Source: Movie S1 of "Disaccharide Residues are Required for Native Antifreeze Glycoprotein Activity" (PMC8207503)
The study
The authors purify antifreeze glycoproteins (AFGPs) from the Antarctic toothfish Dissostichus mawsoni, chemically alter hydroxyl groups on their sugars or add borate, and compare structure, thermal hysteresis (the gap between melting and freezing points) and inhibition of ice recrystallization with the native protein.

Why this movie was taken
It is the native, unmodified reference for the thermal hysteresis measurements. The printed label reads "AFGP 1-5 at 10 mg/mL" (the large isoforms, about 22.1 kDa, in water). There are no cells and no fluorescent marker; it is a single microscope view of a sample in a Clifton nanoliter cryoscope. A seed ice crystal, about 10 µm according to the text, is observed as the temperature is lowered from just below its melting point. The stated cooling rate for these measurements is 0.074 °C/min, without annealing. No clock, temperature readout or scale bar is visible in the frames supplied; playback speed is not stated.

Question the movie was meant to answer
How do the shape and size of an ice crystal behave during cooling in native AFGP solution?

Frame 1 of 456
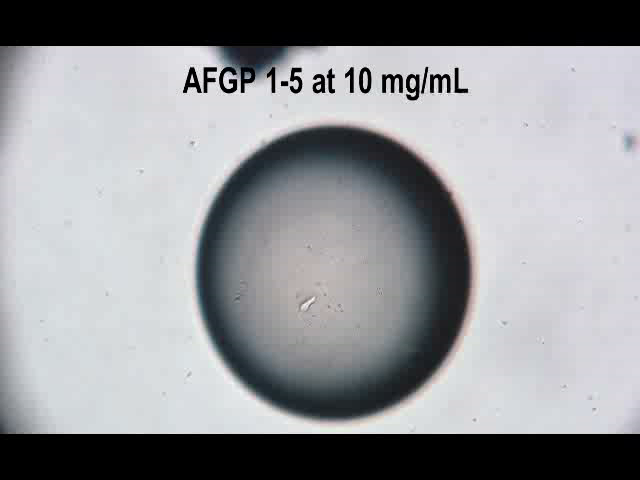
A droplet of toothfish antifreeze solution, probably held in oil, surrounds a tiny seed of ice. In the living fish, these glycoproteins circulate in the blood and other body fluids, where they keep ice crystals from growing in seawater colder than the fluids' own melting point. Each AFGP is a flexible chain of mainly Ala-Ala-Thr repeats, with a galactose-GalNAc disaccharide on each threonine. From other work, AFGPs adsorb to ice, chiefly on prism planes, so the surface can advance only as curved fronts between bound molecules. That curvature lowers the local freezing point (the Gibbs-Thomson effect) and opens the hysteresis gap. Cooling will test how long native AFGP 1-5 can hold the seed before growth escapes, setting the baseline for the versions with altered sugar hydroxyls.

At the start, most of the water is still liquid: the droplet interior is clear, and the likely seed is a small, refractile, elongated body with one tapered end, below the droplet's centre. Its long, uneven outline could reflect AFGP-shaped facets, partial melting or a tilted view; I cannot identify the crystal axes or a clean hexagonal bipyramid. The finer specks nearby may be debris or other small ice fragments. One frame cannot show whether growth is arrested; that requires the outline to stay fixed as cooling proceeds.

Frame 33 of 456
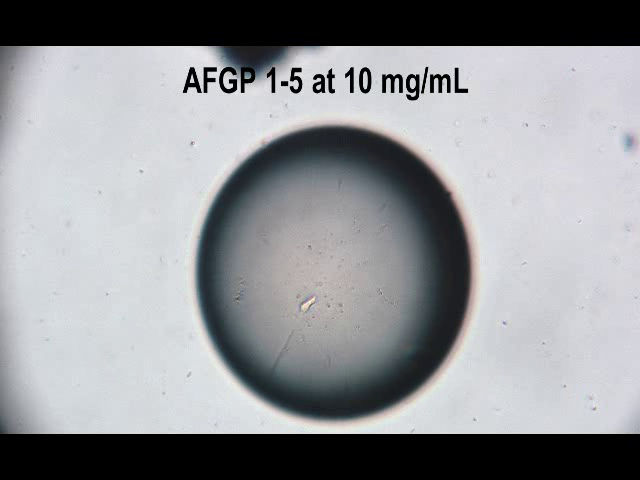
The seed itself is unchanged, but ice has probably begun to grow beside it as a thin, straight spicule toward the lower rim of the droplet. The seed keeps its length, tilt and position, which fits adsorbed glycoproteins pinning its surface; a temperature still very near melting would look the same.

Once early compression has cleared, by about frame 13, the line between the seed and the rim is barely detectable. It then darkens roughly threefold by frame 33, while the specks around it do not change in step. A scratch would not do that, so this is more likely growing ice. It does not visibly join the seed and is not quite in line with the seed's long axis, so the link may be too thin to see, or a separate crystal may be growing in from the rim.

A spicule need not mean that hysteresis has ended. In other work, moderately active antifreeze proteins leave the basal plane of ice uncovered and crystals grow along the c-axis inside the hysteresis gap [PMC4233703]. The freezing point is instead marked by a sudden burst, and none is seen here.

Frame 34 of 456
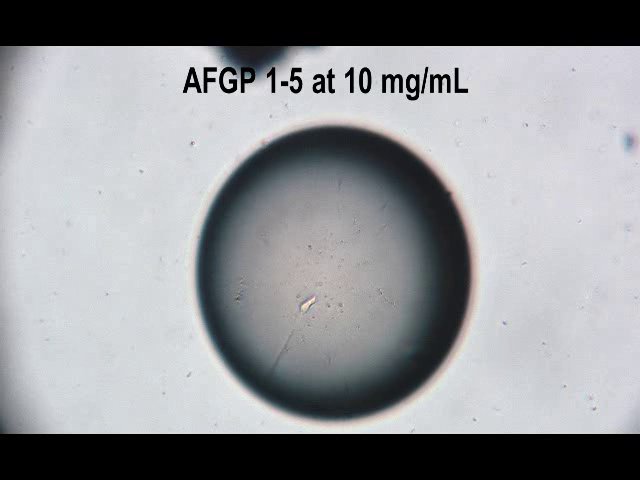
The ice seed did not visibly change over this single-frame step: its length, tapered end and broad end match the previous frame, so the crystal shows neither growth nor melting. That is consistent with adsorbed AFGP still pinning the surface, but it adds almost no independent support. At 0.074 °C/min, unless the playback is heavily sped up, one frame should lower the temperature far too little to challenge the glycoprotein.

The straight line toward the droplet rim also keeps both its ends and its gap from the seed, with at most a trace of further darkening. Its earlier steady darkening still makes slow spicule growth more likely than a surface mark. One frame is too short for growth that gradual to show, so the stillness here does not count against it.

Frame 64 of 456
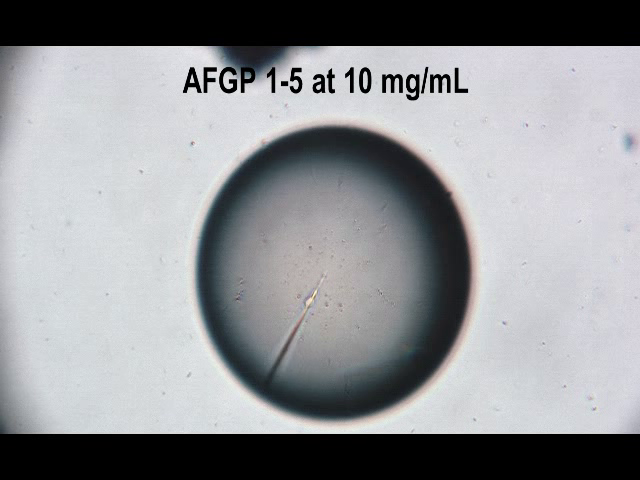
The ice is now clearly growing along one axis: it extends from both sides of the seed as a straight needle. The arm toward the droplet rim becomes continuous with the seed by about frame 44 and thickens steadily. A thinner, tapered arm appears on the opposite side from about frame 40, lengthens, and then nearly stops as the first arm keeps darkening. Meanwhile the seed, first set about 20° off the needle, turns almost into line with it, and from about frame 52 it begins to shift inward, by roughly a third of its own length. The growing needle is probably pushing or carrying it.

The likely cause is that cooling drives growth at the needle's tips, where antifreeze covers the ice least. In other work, AFGPs have been proposed to adsorb only to non-basal planes [PMC4233703], which would suppress sideways growth and leave the c-axis open. The slender shape fits that, though the axis cannot be identified here. The seed's middle barely widens, suggesting its sides remain pinned. Growth is gradual rather than burst-like, so it may still lie inside the hysteresis gap, but without a clock its true rate is unknown.

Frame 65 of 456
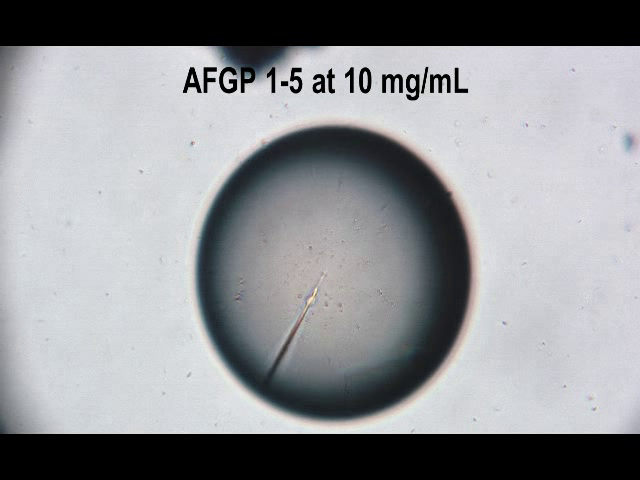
The ice needle keeps its single-axis form over this one-frame step. The thin arm pointing into the droplet ends at the same place, and no side branches or new crystals appear, so its tip has stalled or is growing too slowly to resolve here. The arm toward the rim looks slightly more solid where it leaves the seed, which continues its earlier thickening, but a change this small could also be an image-compression refresh.

If that thickening is real, ice is still being added to the needle's flanks, so adsorbed AFGP is slowing sideways growth there rather than stopping it completely. One possibility is that freshly grown ice is exposed before enough glycoprotein has bound to it, leaving gaps through which the surface can creep. The difference between the two arms is probably local, for instance in AFGP coverage or heat removal near the rim, but the frames cannot separate these causes.

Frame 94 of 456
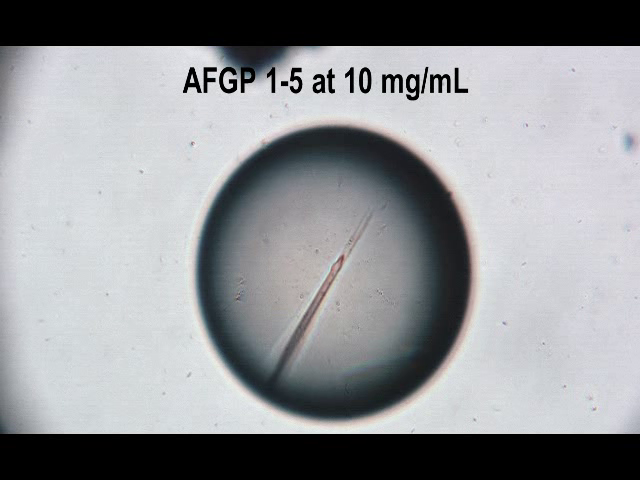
The ice keeps growing along one axis, first as a moving needle and then as a longer inner arm. The seed's bulge slides steadily into the droplet along the needle, and the arm behind it lengthens and widens. Debris just ahead of the bulge is carried along with it, while specks farther to the side hardly move. The arm ahead keeps nearly constant length until around frame 84, then roughly doubles by frame 94. Its sharpest step coincides with a refresh of the compressed video, which may have revealed a thin tip already there, so a sudden surge is not proven.

Ice is probably being added near the rim, where the needle braces against the droplet edge and pushes the seed inward. Drift, or a thickened growth front mistaken for the seed, is less likely but possible.

The seed's bulge barely widens and no side branches form, so AFGP still appears to hold back lateral growth. The broadening rim arm, now flanked by faint pale edges, shows that this is incomplete, supporting the earlier flank creep, although optical halos may exaggerate the width. A faint oblique edge also appeared near the rim end as that arm thickened, from about frame 64; it could be a refracted image of the needle, a crease in the droplet surface or a thin ice sheet.

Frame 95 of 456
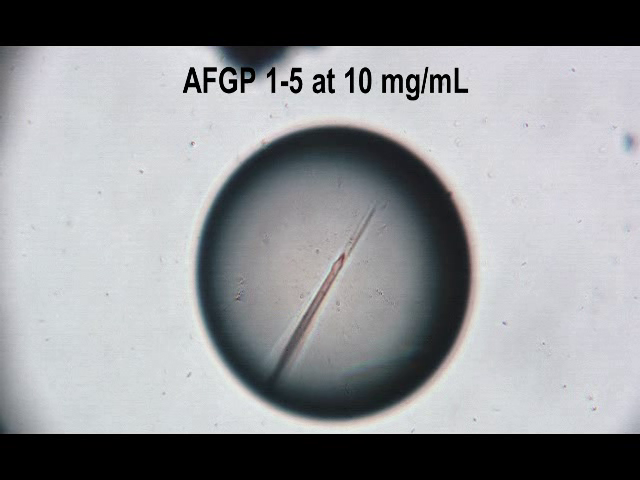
The inner needle arm is still gaining ice, if only slightly: its solid, dark part reaches a little farther into the droplet than one frame earlier, and its shaft looks darker and more continuous. The seed's bulge shifts inward by a barely resolvable amount while the specks beside it stay put, so some of the tip's advance is probably carriage from behind. The tip seems to move slightly more than the bulge, which hints at new ice at the tip too, though a sharper video refresh could produce much of the darkening.

If the darkening is real, the arm laid down in the recent rapid extension is now thickening, much as the rim arm did earlier. That would fit a sequence in which the tip escapes first and the fresh flanks fill in slowly as AFGP adsorbs and limits them. The bulge and rim arm do not measurably widen and no side branches appear, so sideways growth remains strongly restrained.

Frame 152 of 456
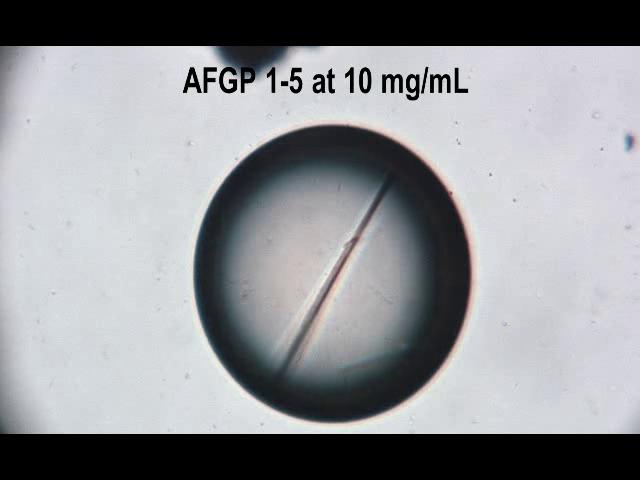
The needle now spans the visible droplet: its inner tip keeps advancing along the same axis and enters the dark far margin by about frame 114. Refraction there hides the tip, so the end of visible lengthening does not show that AFGP has re-arrested it; the droplet boundary may simply be blocking it.

Ice also fills in behind the tip, as the inner arm changes from a faint thread to a solid shaft. The seed's bulge shrinks to a one-sided shoulder, probably because the arms have thickened toward its width, though rolling of the needle could contribute. The bulge still creeps inward, more slowly after frame 114, which suggests that some ice is still being added near the original rim or that the needle is being pushed along.

No side branches or new crystals appear, so adsorbed AFGP probably still restrains lateral growth while axial growth proceeds. The late blurring of specks and broader dark margin indicate a focus or droplet-shape change, so the apparent thinning of the rim arm is not evidence of melting.

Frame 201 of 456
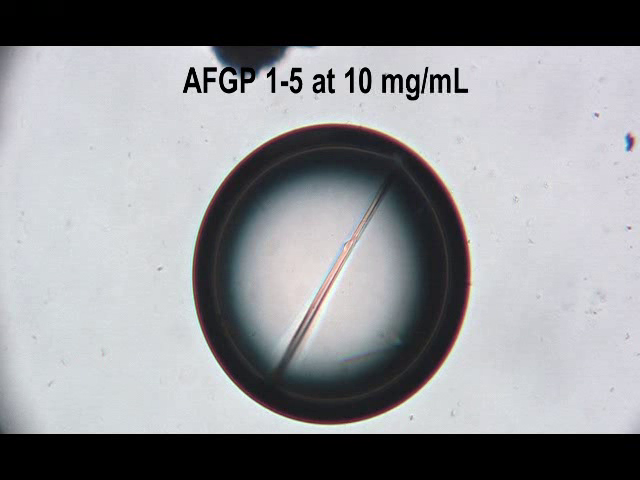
The ice needle is still lengthening slowly, at the inner end hidden in the droplet margin. A focus change from about frame 155 brings out a faint ring in that margin. It bends where the inner tip points, and the bend moves steadily outward, by about 4% of the droplet's diameter by frame 201, while the ring away from the needle hardly shifts. The tip is therefore probably pressing on the droplet surface and pushing it out, although refraction hides the contact itself. The boundary seems to slow axial growth rather than end it.

The seed's shoulder and a small mark on the rim arm stay in place, whereas earlier the shoulder crept inward. The needle as a whole has stopped sliding, so the tip probably advances by adding ice there, with the shaft wedged across the droplet.

The same focus change, which sharpens the needle as the droplet's specks blur, reveals a clear shaft with two edges, slightly broader in the rim arm. The sharper edges and paler core are thus not evidence of melting or new growth. No resolvable widening, side branches or new crystals appear. If cooling continues, adsorbed AFGP is probably still blocking the flanks at deeper supercooling.

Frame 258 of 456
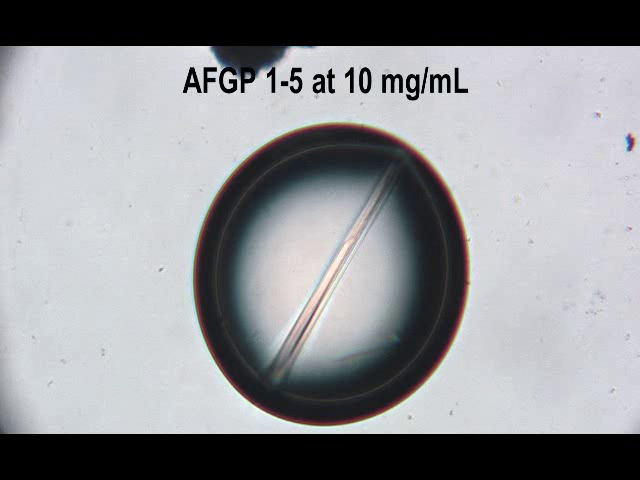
The ice is now growing sideways as well: the needle thickens along its whole visible length, roughly doubling the width of the inner arm. Widening shows first in the inner arm, soon after frame 201, and in the rim arm by about frame 240. The seed's shoulder, once an edge, becomes a mark inside the shaft, so ice has probably been added beyond the old flanks. Focus changes could exaggerate the width, but would not readily explain this overgrowth.

Further cooling has probably raised supercooling enough for ice to creep between adsorbed AFGP molecules. The flank pinning of the previous note was therefore temporary. It is not lost altogether, because the sides stay nearly straight and no branches appear. Several lengthwise lines now run inside the shaft, suggesting ridges, stacked facets or fused parallel needles; internal refraction could also produce them.

Lengthening continues alongside this. The bend in the droplet's faint ring moves farther out at the inner end, and the droplet becomes about 2% longer along the needle and 2% narrower across it. That shape change favours a needle pushing at both ends over a simple swelling of the droplet.

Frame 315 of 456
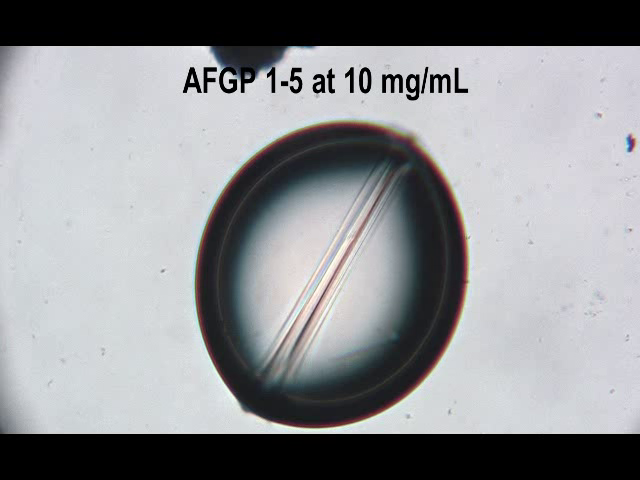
The ice now grows strongly in both directions that AFGP had restrained: it widens into a broad, ribbed shaft, roughly doubling in apparent width, while both ends force the droplet outward. A small dark point breaks the outline at the original rim end first, by about frame 270, and the inner arm's end bulges soon after, from about frames 277–284. Both ends are sharp corners by about frame 300, leaving the droplet lemon-shaped. The droplet lengthens by about 5% along the needle while narrowing across it, so pushing tips explain the shape better than expansion on freezing.

The flanks widen quickly from about frame 268 and then stop rather abruptly at about frame 305, while the ends keep pushing out. The sides may have been re-pinned by AFGP while the tips stayed less protected.

The seed's old mark stays nearly in place inside the shaft as new edges appear beyond both flanks, which supports added ice rather than sliding or focus change. These edges run parallel to the needle, so adsorbed AFGP probably still slows and shapes sideways growth, with ice advancing as ridges or stacked layers, or as fused parallel needles. No oblique branches appear, and much of the droplet still looks liquid.

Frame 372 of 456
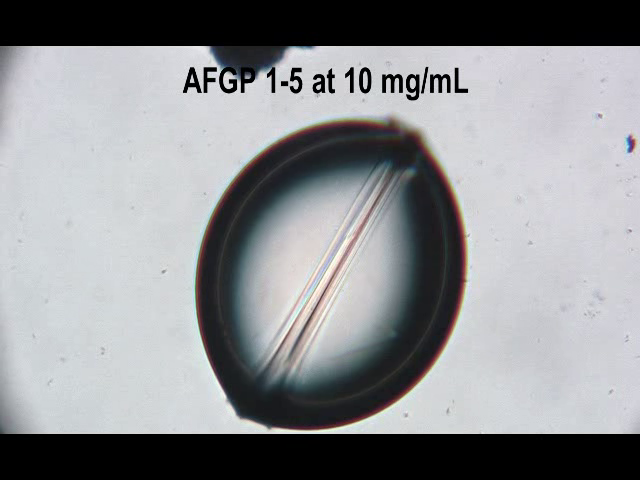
The ice is still growing at its ends, while its flanks no longer advance. The droplet is stretched by about another 5% along the shaft's axis, more slowly after about frame 345, and both pushed-out ends change from single points to blunt, two-cornered caps. In the clear interior, the ribs and the seed's old mark keep almost the same spacing and position.

The blunt caps are roughly as broad as the shaft, so probably several parallel ridges or fused needles are now reaching the boundary, rather than one leading tip. Ice spreading sideways beneath the droplet surface could look the same, and refraction hides the contact.

The still flanks suggest that AFGP has adsorbed densely enough to hold them again, perhaps because growing ice rejects the glycoprotein into the remaining liquid and concentrates it there. A held temperature alone fits less well, because the ends went on growing after the sides had stopped. Thickening along the viewing direction would go unseen. No branches or separate crystals appear.

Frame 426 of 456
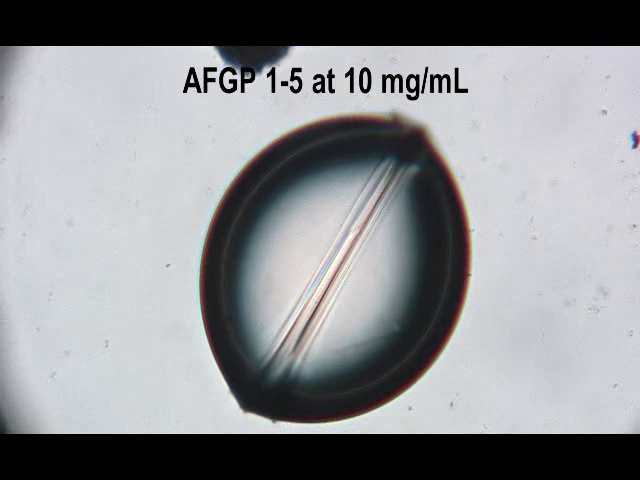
The ice has now nearly stopped at its ends as well as on its flanks. The droplet lengthens by less than 1% more, and not measurably after about frame 385, while the blunt caps keep their shape and the ribs and the seed's old mark hold their spacing. The small late shift carries droplet and outside specks together, so it is drift of the view, not the needle pushing. The end growth described in the previous note has therefore stalled.

The clear regions beside the shaft still look liquid. At 10 mg/mL, AFGP is only about 0.45 mM, which would lower the melting point by roughly a thousandth of a degree, so ordinary solute concentration is a weak brake. If the droplet remains supercooled, adsorbed AFGP is probably holding the exposed surfaces again; a paused or slowed temperature ramp would look the same.

The faint oblique edge near the original rim end is not new: it has been there since the rim arm first thickened, and it is no stronger now. It could be a crease in the droplet surface, a refracted image of the shaft or a thin ice sheet; it shows no advancing tip.

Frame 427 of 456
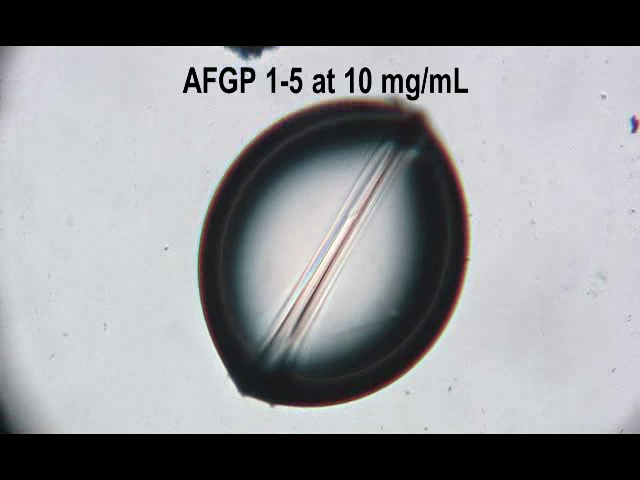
The ice did not visibly change over this one-frame step. The droplet, its blunt caps and the specks outside it all jump together by the same amount, so the stage or camera moved and the needle did not push the droplet. Relative to the droplet, the ribs, the seed's old mark and both ends of the shaft keep their places, and the clear regions beside the shaft still look liquid.

The stall at both ends and along the flanks therefore continues, though one frame adds little evidence that AFGP has pinned the surfaces again. Someone may have recentred the sample, which would fit an operator still following the crystal, but it says nothing about whether cooling continues.

The faint oblique edge near the original rim end moves with the droplet and does not lengthen, so it is not a fixed mark in the optics. A crease in the droplet surface or a stalled ice sheet both remain possible.

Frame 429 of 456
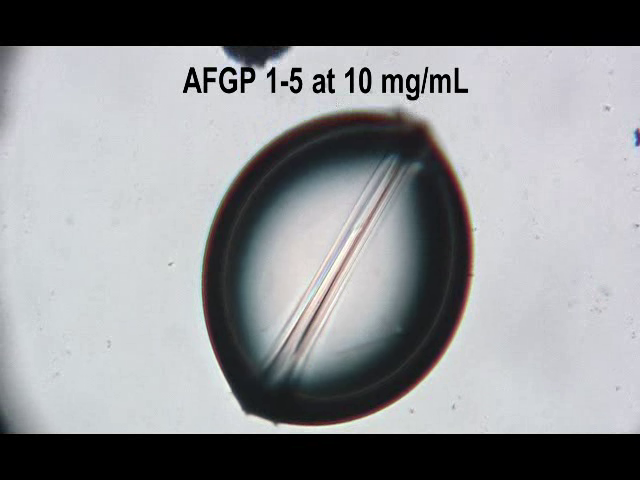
The ice did not visibly grow or melt over these two frames, so the stall at its ends and flanks continues. The whole view slides further in the same direction as before, and the droplet looks slightly longer along that direction. The specks outside spread apart by about the same proportion, so this is probably image distortion while the stage moves, not the needle's ends pushing the droplet outward again.

Once that shift is allowed for, the ribs, the seed's old mark and the blunt caps keep their places relative to one another. The faint oblique edge also travels with the droplet and does not lengthen, and the regions beside the shaft still look liquid. Adsorbed AFGP could be holding the exposed surfaces, but so short an interval, with the temperature unseen, neither strengthens nor weakens that reading.

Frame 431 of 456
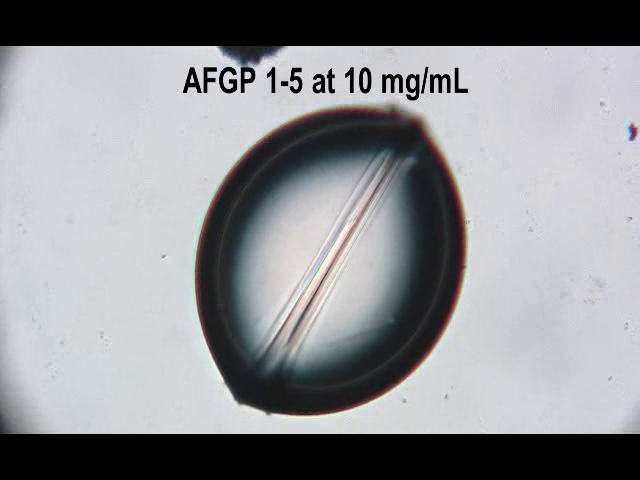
The ice again shows no resolvable growth or melting, so its ends and flanks remain stalled. The slight lengthening of the droplet in the previous frames has already reversed, and the specks outside have drawn closer together with it, before the whole view shifts again. Ice tips that had pushed the droplet outward would not be expected to retract and take outside specks with them, so this supports the earlier reading of image distortion during stage movement.

Relative to the droplet, the ribs, the seed's old mark and the blunt caps hold their places. The faint oblique edge also travels with the droplet without extending, and the regions beside the shaft stay clear. Adsorbed AFGP may still be restraining the exposed ice, but two frames with no temperature readout cannot separate that from a held temperature.

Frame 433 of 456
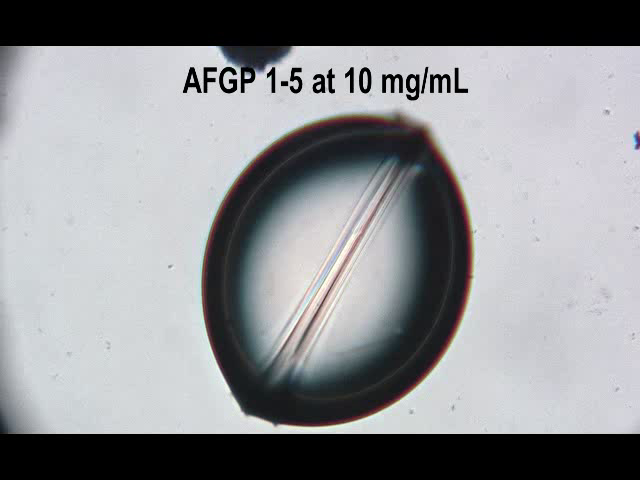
The ice shows no resolvable growth or melting, so the stall at its ends and along its flanks continues. After one still frame the whole view jumps again, and the droplet lengthens very slightly in the direction of that jump. Specks outside spread apart by a similar amount, so this is probably the same image distortion during stage movement that reversed itself before, not ice tips pushing outward.

Relative to the droplet, the ribs, the seed's old mark and the blunt caps keep their places, and the regions beside the shaft still look liquid. The faint oblique edge travels with the droplet and looks softer in the shifted frame, but fine detail is lost there generally, so this does not show a thin ice sheet melting. Adsorbed AFGP may still be pinning the exposed ice, but these frames add almost nothing to that case.

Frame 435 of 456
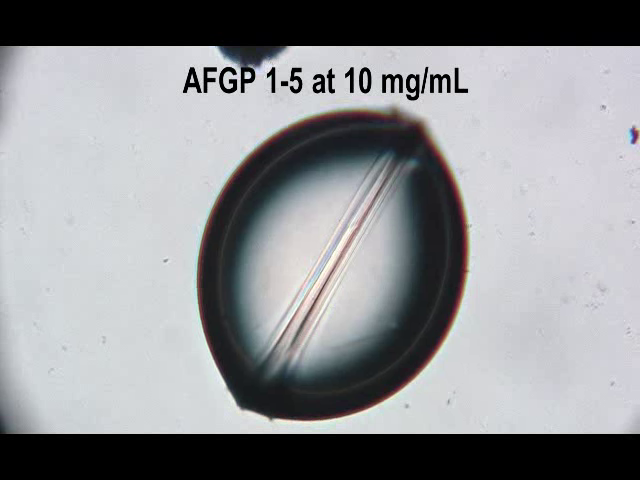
The ice still shows no resolvable growth or melting, so the stall at its ends and along its flanks continues. The view shifts again, this time carrying the droplet and the outside specks by nearly the same amount. The droplet keeps its length and width, so neither tip has pushed its boundary further out. The ribs, the seed's old mark and the blunt caps also hold their places within the droplet.

The faint oblique edge near the original rim end, which had looked softer, is clearer again in the same place and no longer than before. That supports the earlier reading that it had lost image detail rather than melted, but does not settle whether it is a crease or a thin ice sheet.

The regions beside the shaft still look liquid. Adsorbed AFGP may be restraining the ice, but with the temperature unseen, a held temperature remains equally possible.

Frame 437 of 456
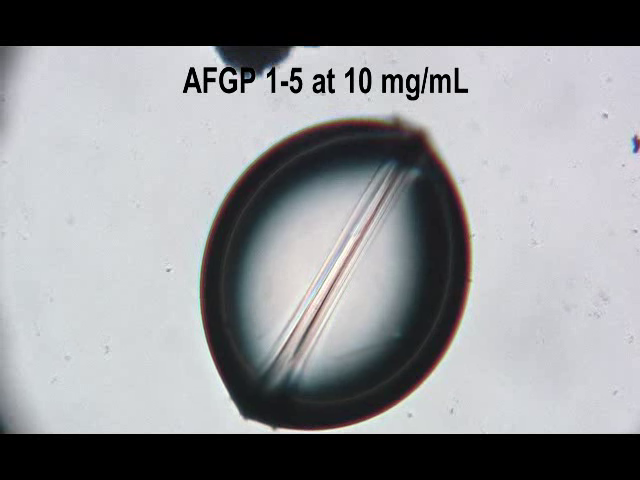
The ice shows no resolvable growth or melting, so the stall at its ends and along its flanks continues. The droplet slides steadily over both frames, and the outside specks move with it by nearly the same amount, so this is still movement of the stage or view. Its length and width stay the same, which means neither tip has pushed the boundary outward.

Within the droplet, the ribs, the seed's old mark, the blunt caps and the faint oblique edge all keep their places, and the regions beside the shaft still look liquid. If the solution remains supercooled, the lack of new spicules or branches fits adsorbed AFGP restraining the exposed ice. Two frames are too few to test that, and a held temperature would look the same.

